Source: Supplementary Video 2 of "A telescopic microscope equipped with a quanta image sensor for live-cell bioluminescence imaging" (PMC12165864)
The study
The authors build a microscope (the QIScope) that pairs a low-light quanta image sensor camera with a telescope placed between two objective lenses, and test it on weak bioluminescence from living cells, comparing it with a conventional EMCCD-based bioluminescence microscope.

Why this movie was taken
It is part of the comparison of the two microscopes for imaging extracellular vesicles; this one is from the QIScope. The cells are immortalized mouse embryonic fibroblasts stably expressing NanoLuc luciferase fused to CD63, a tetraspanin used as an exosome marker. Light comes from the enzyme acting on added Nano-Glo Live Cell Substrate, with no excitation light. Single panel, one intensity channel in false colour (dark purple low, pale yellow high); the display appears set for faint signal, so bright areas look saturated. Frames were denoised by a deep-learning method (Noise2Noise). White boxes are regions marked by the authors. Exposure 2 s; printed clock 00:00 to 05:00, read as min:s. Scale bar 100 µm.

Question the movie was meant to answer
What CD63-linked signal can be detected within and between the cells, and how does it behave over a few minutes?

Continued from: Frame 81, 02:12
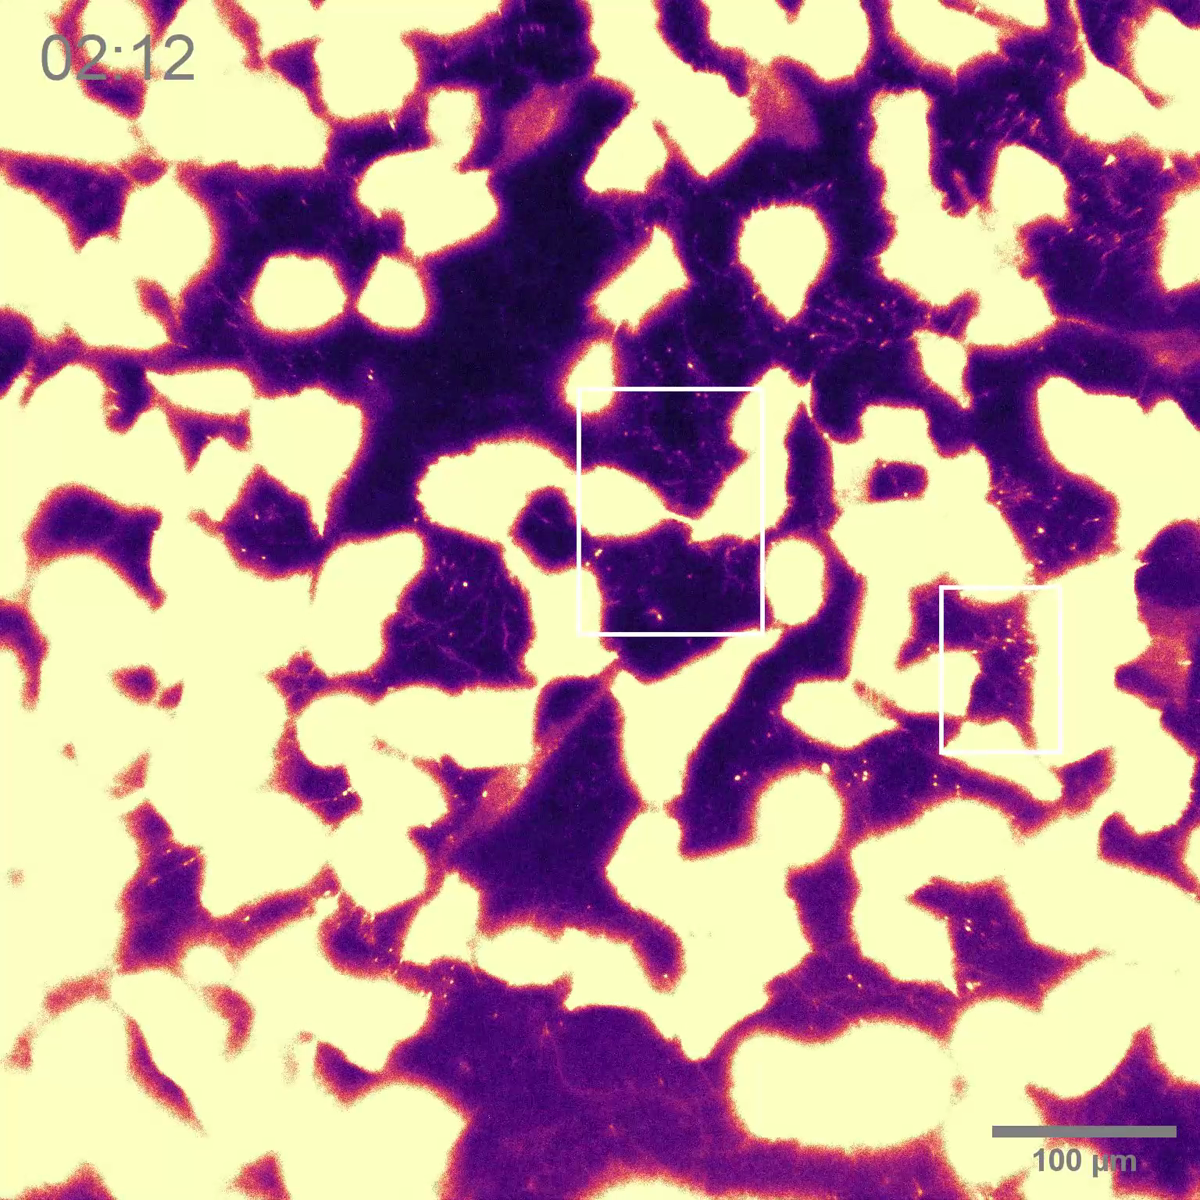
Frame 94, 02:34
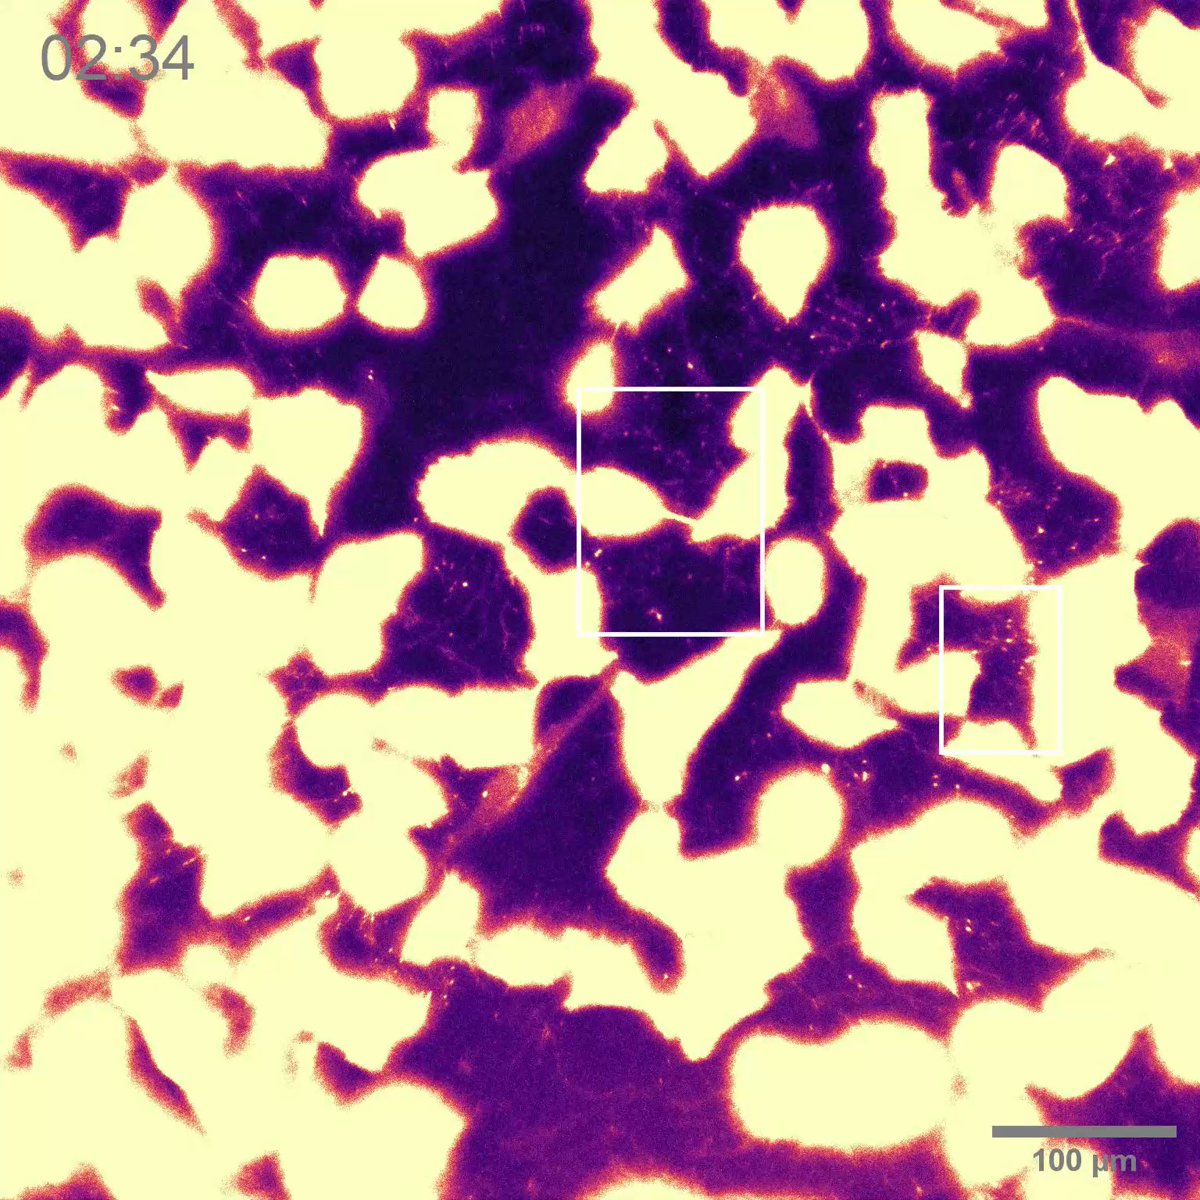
The CD63 between these fibroblasts stays anchored for another 22 s, with no lasting release, uptake or transport. The close group in the larger box and the lone punctum in the thread-filled gap hold their places. Faint threads there, and puncta along the cell margin in the smaller box, look a little weaker now, but this is within their flicker and does not show loss of CD63.

The narrow links between neighbouring cells also persist: a fine strand just above the larger box, and a thicker bridge within it where two cells meet. Neither link visibly lengthens, thins or breaks, so these neighbours are not measurably pulling apart. The fine strand is probably a retraction fibre or slender cell process carrying CD63 in its membrane. A tunnelling nanotube is possible, but this movie cannot show whether the two cells share cytoplasm, and no bead crosses between them.

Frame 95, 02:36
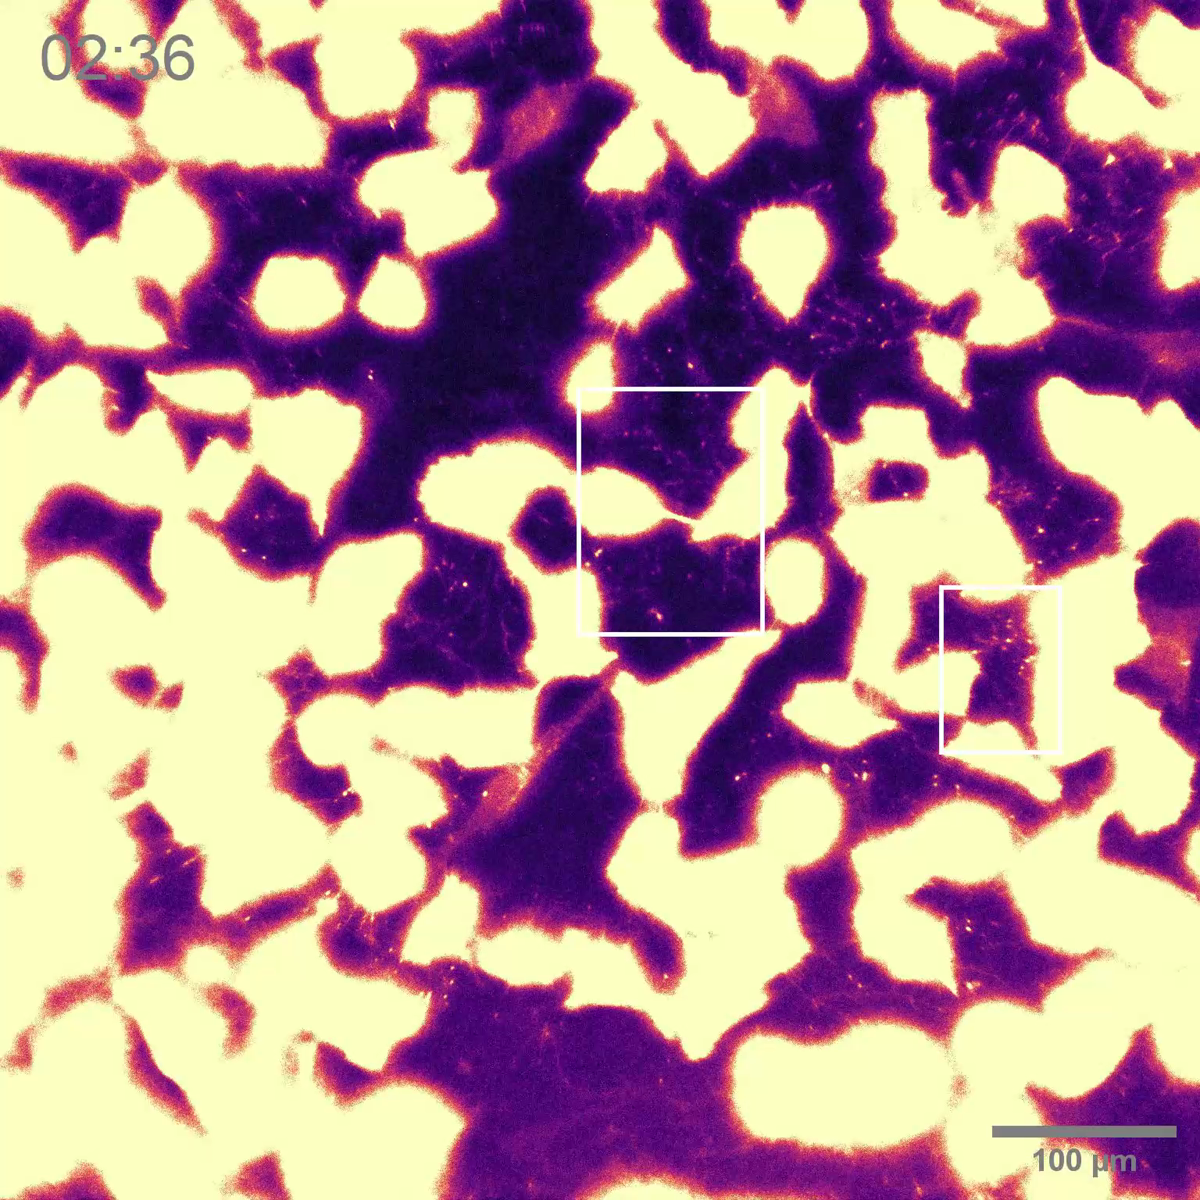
The fibroblasts and the CD63 between them do not change in any one place over these 2 s, but the whole field dims slightly from one exposure to the next. Cell margins, weakly expressing cells and gaps all lose roughly 5 to 10% of their displayed signal, including the nearly empty upper gap. A local loss of CD63 would not do this, and a fall in substrate or oxygen should take longer than one exposure. A shift in intensity scaling is therefore more likely, and small field-wide dips of this kind cannot be read as biology.

The pair of puncta in the polygonal gap and the lone punctum in the thread-filled gap keep their places. At the edge of the large upper gap, a small pair of puncta also holds its place just off a bright cell, within a faint haze that fades into the nearly empty space beyond. That haze is probably a thin lamella or membrane left close to the cell, with the puncta attached to it, although light spreading from the bright cell could add to it. This local pattern fits CD63 deposited or held near cells better than vesicles spread evenly through the medium.

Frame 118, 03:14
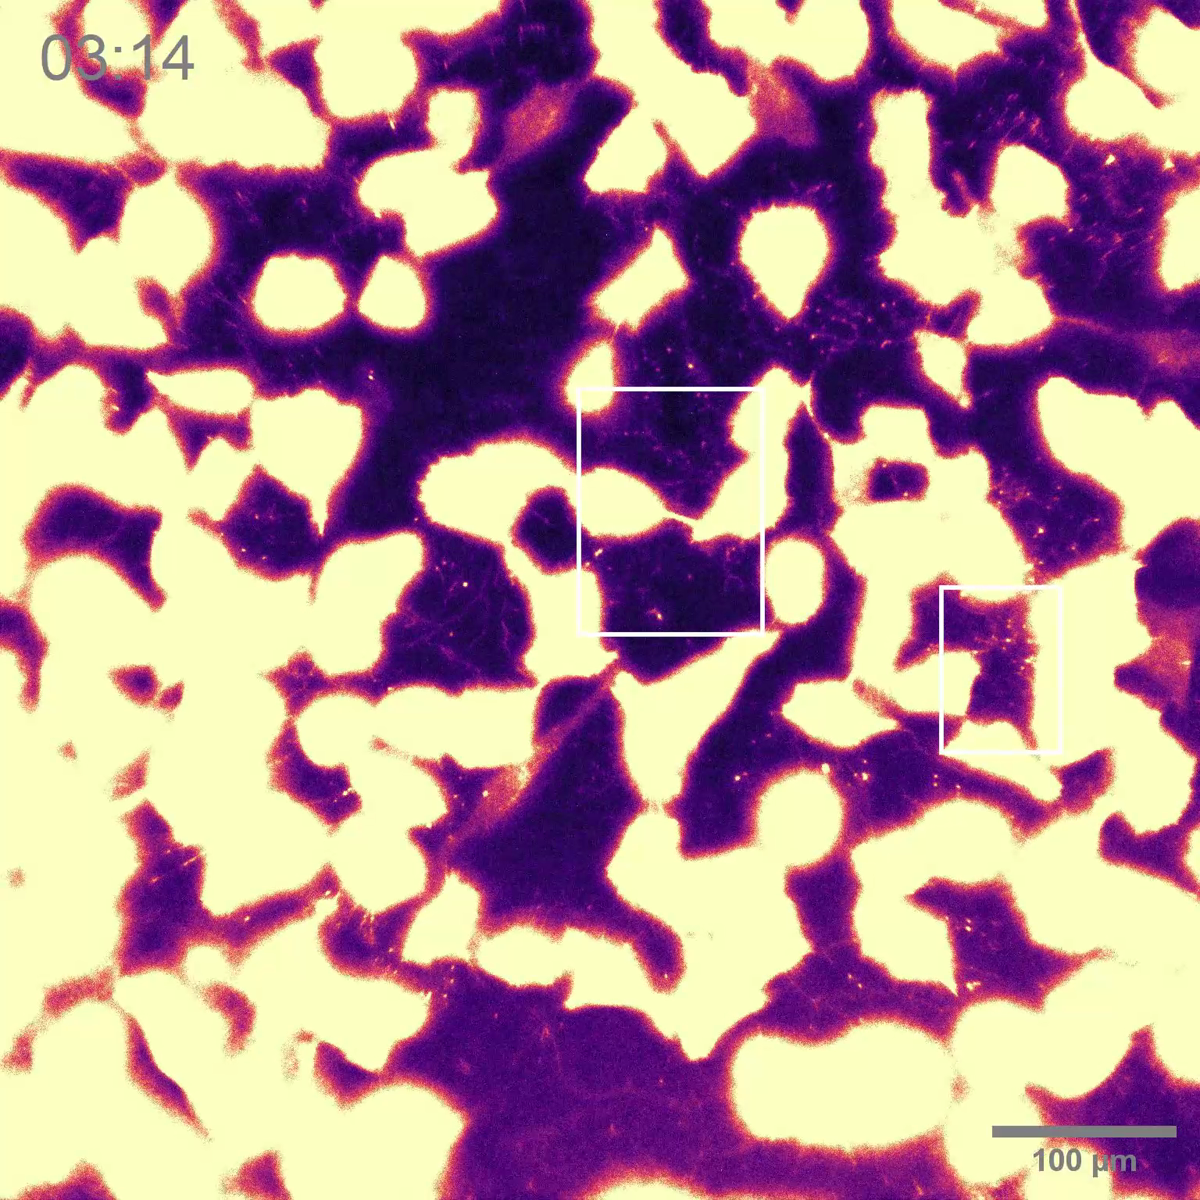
The CD63 between these fibroblasts stays anchored for another 38 s, and no release, uptake or transport can be followed. The lone punctum in the thread-filled gap and the close group in the larger box have now stayed close to their starting places for over three minutes, the lone one to within about 1 µm. Any net wandering is therefore at least a thousandfold slower than free diffusion of a 100 nm vesicle, although a short tether could still allow small, unresolved jiggling.

Threads that looked weaker at 02:34 are again visible along the same paths, which supports flicker rather than loss of CD63. In the gap beside the tall, column-like cell, short streaks also keep their shared orientation. They may be retraction fibres or membrane strips left along old adhesion sites as a cell edge withdrew, but that withdrawal is not seen here.

Two slow trends now emerge. The teardrop-shaped cell has shifted about 1.5 µm since the start while neighbouring puncta stayed put, as expected of a slowly crawling fibroblast. The broad lower gap and some weakly expressing cells glow up to about a tenth less than at first, so enzyme output is probably easing down slowly, perhaps as substrate is used.

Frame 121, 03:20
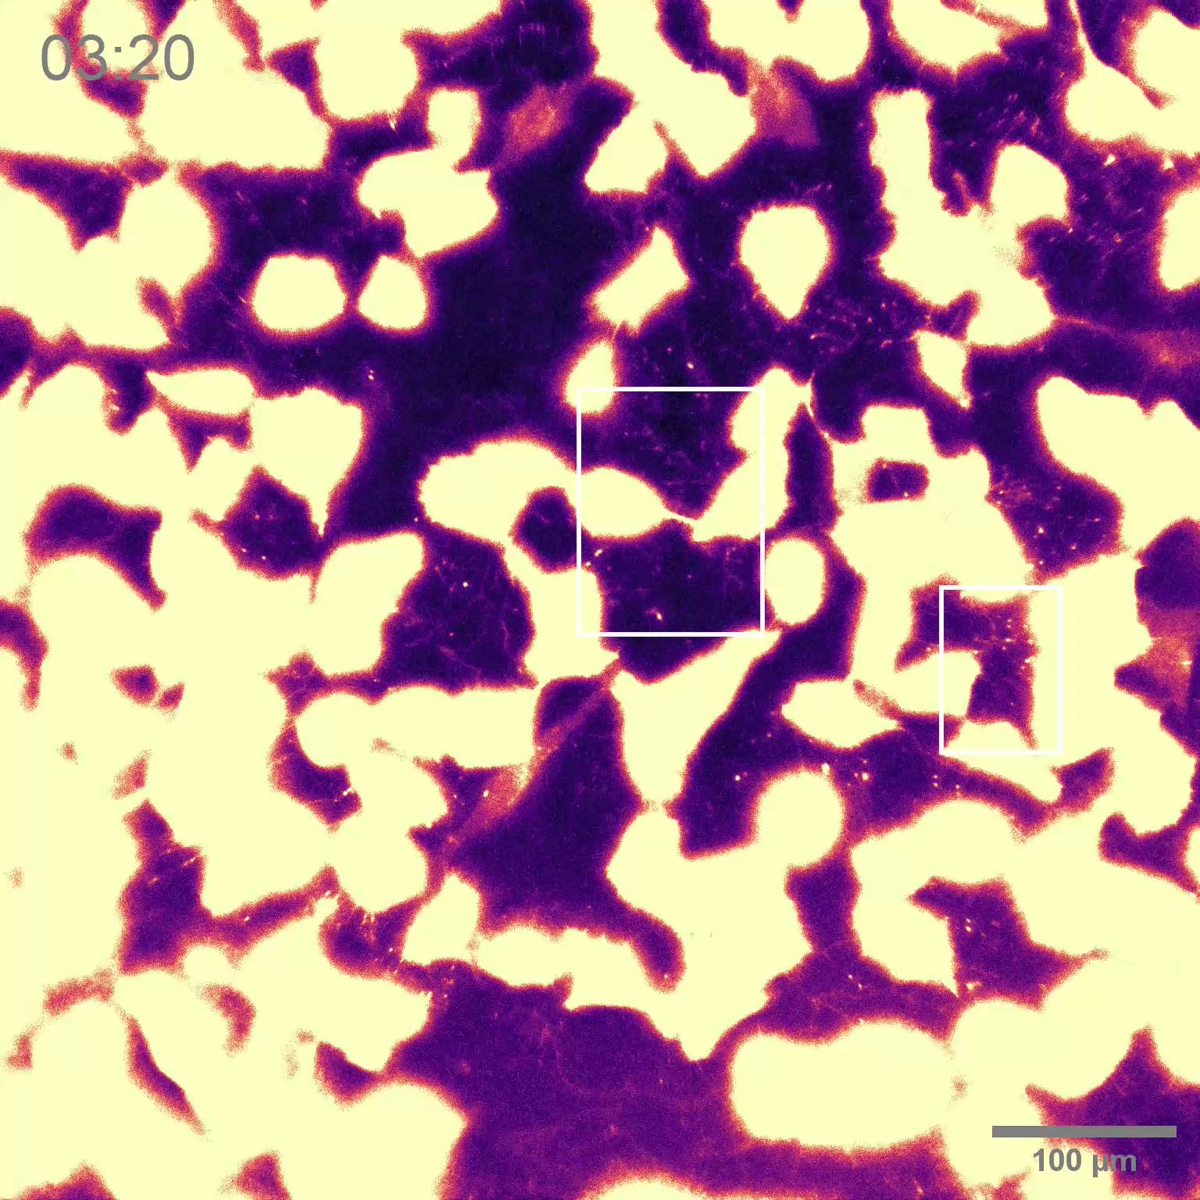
The fibroblasts and the CD63 between them show no clear change over these 6 s. The bright punctum in the polygonal gap, the close group in the larger box and the short winding threads beside the teardrop-shaped cell persist from one exposure to the next without hopping. Cargo moving steadily at about 1 µm/s would step roughly 2 µm per exposure and cover 6 µm in all, enough to follow as a track, yet no bright bead makes such a run. Slower or intermittent movement, and cargo inside the saturated cells, would be missed.

Just inside the larger box's left edge, a bright punctum beside the cell margin stays put, while a fainter companion looks a little clearer by 03:20. This is probably the flicker seen in other dim specks. A vesicle docking or leaving the cell there would need a signal that persists or moves along a traceable path, which these frames do not show.

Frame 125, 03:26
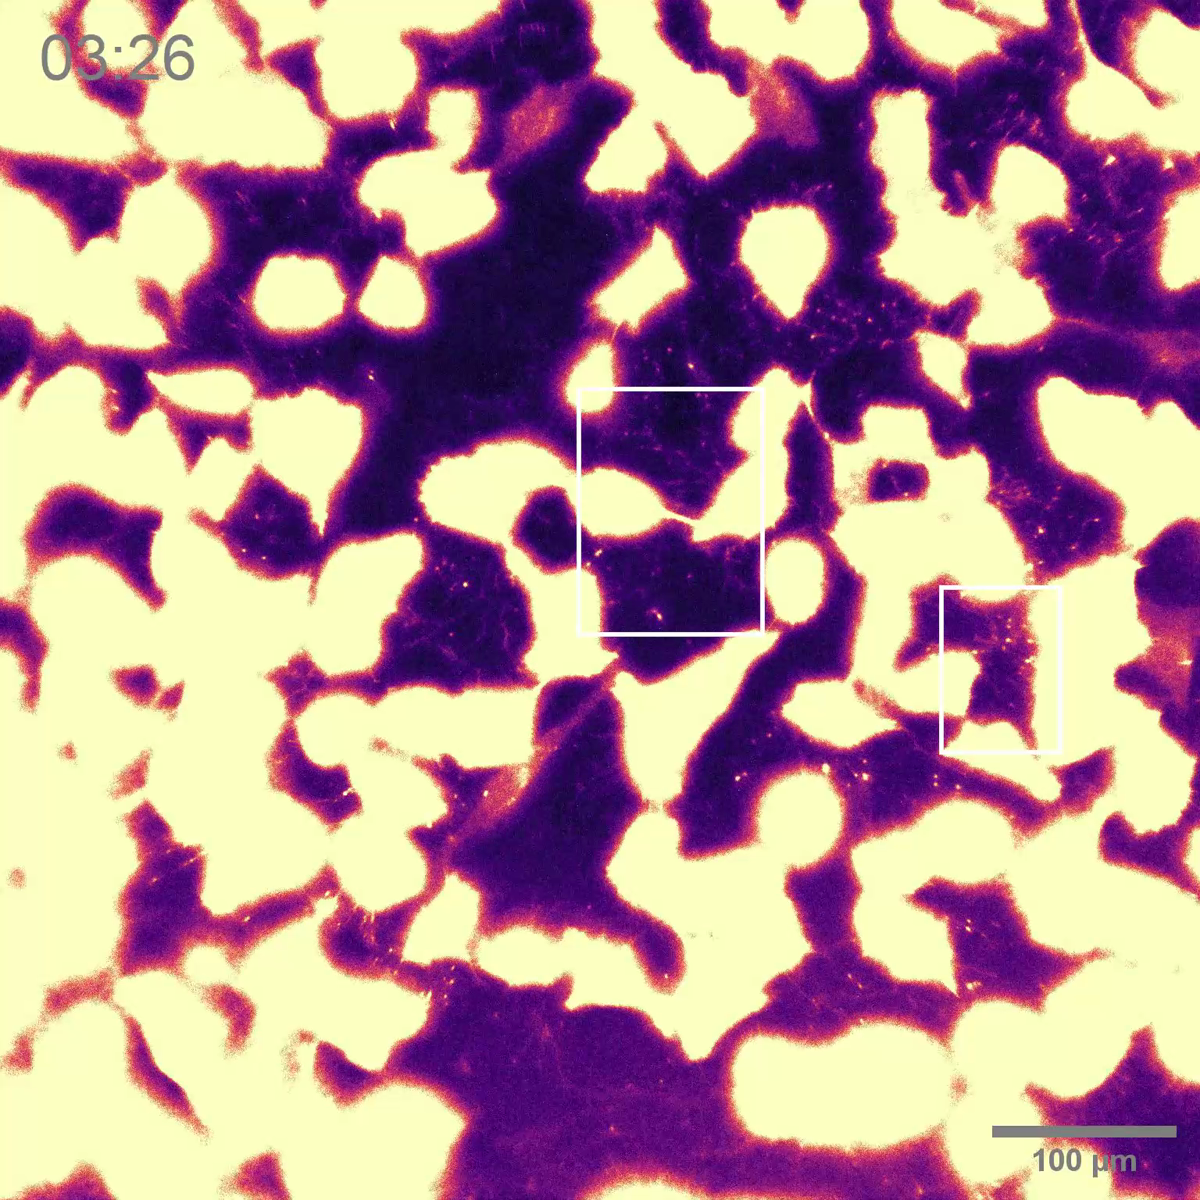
The fibroblasts and the CD63 between them show no clear change over these 6 s. The lone punctum in the thread-filled gap, the close group in the larger box and the main threads stay put, as expected for anchored membrane or adherent vesicles.

Just inside the larger box's left edge, the faint companion beside the bright punctum weakens and then becomes clear again at the same spot. This supports reading its earlier brightening as flicker rather than docking or departure. Other bright puncta do not fade with it, so a general swing in substrate or oxygen is unlikely; too few photons per exposure is the simpler explanation.

A bright bead on the slender cell edge beyond that box's upper right side also stays put, as it has since the start of the movie. It is probably CD63 concentrated in a local swelling of that thin process, or a vesicle already bound there, rather than a new arrival.

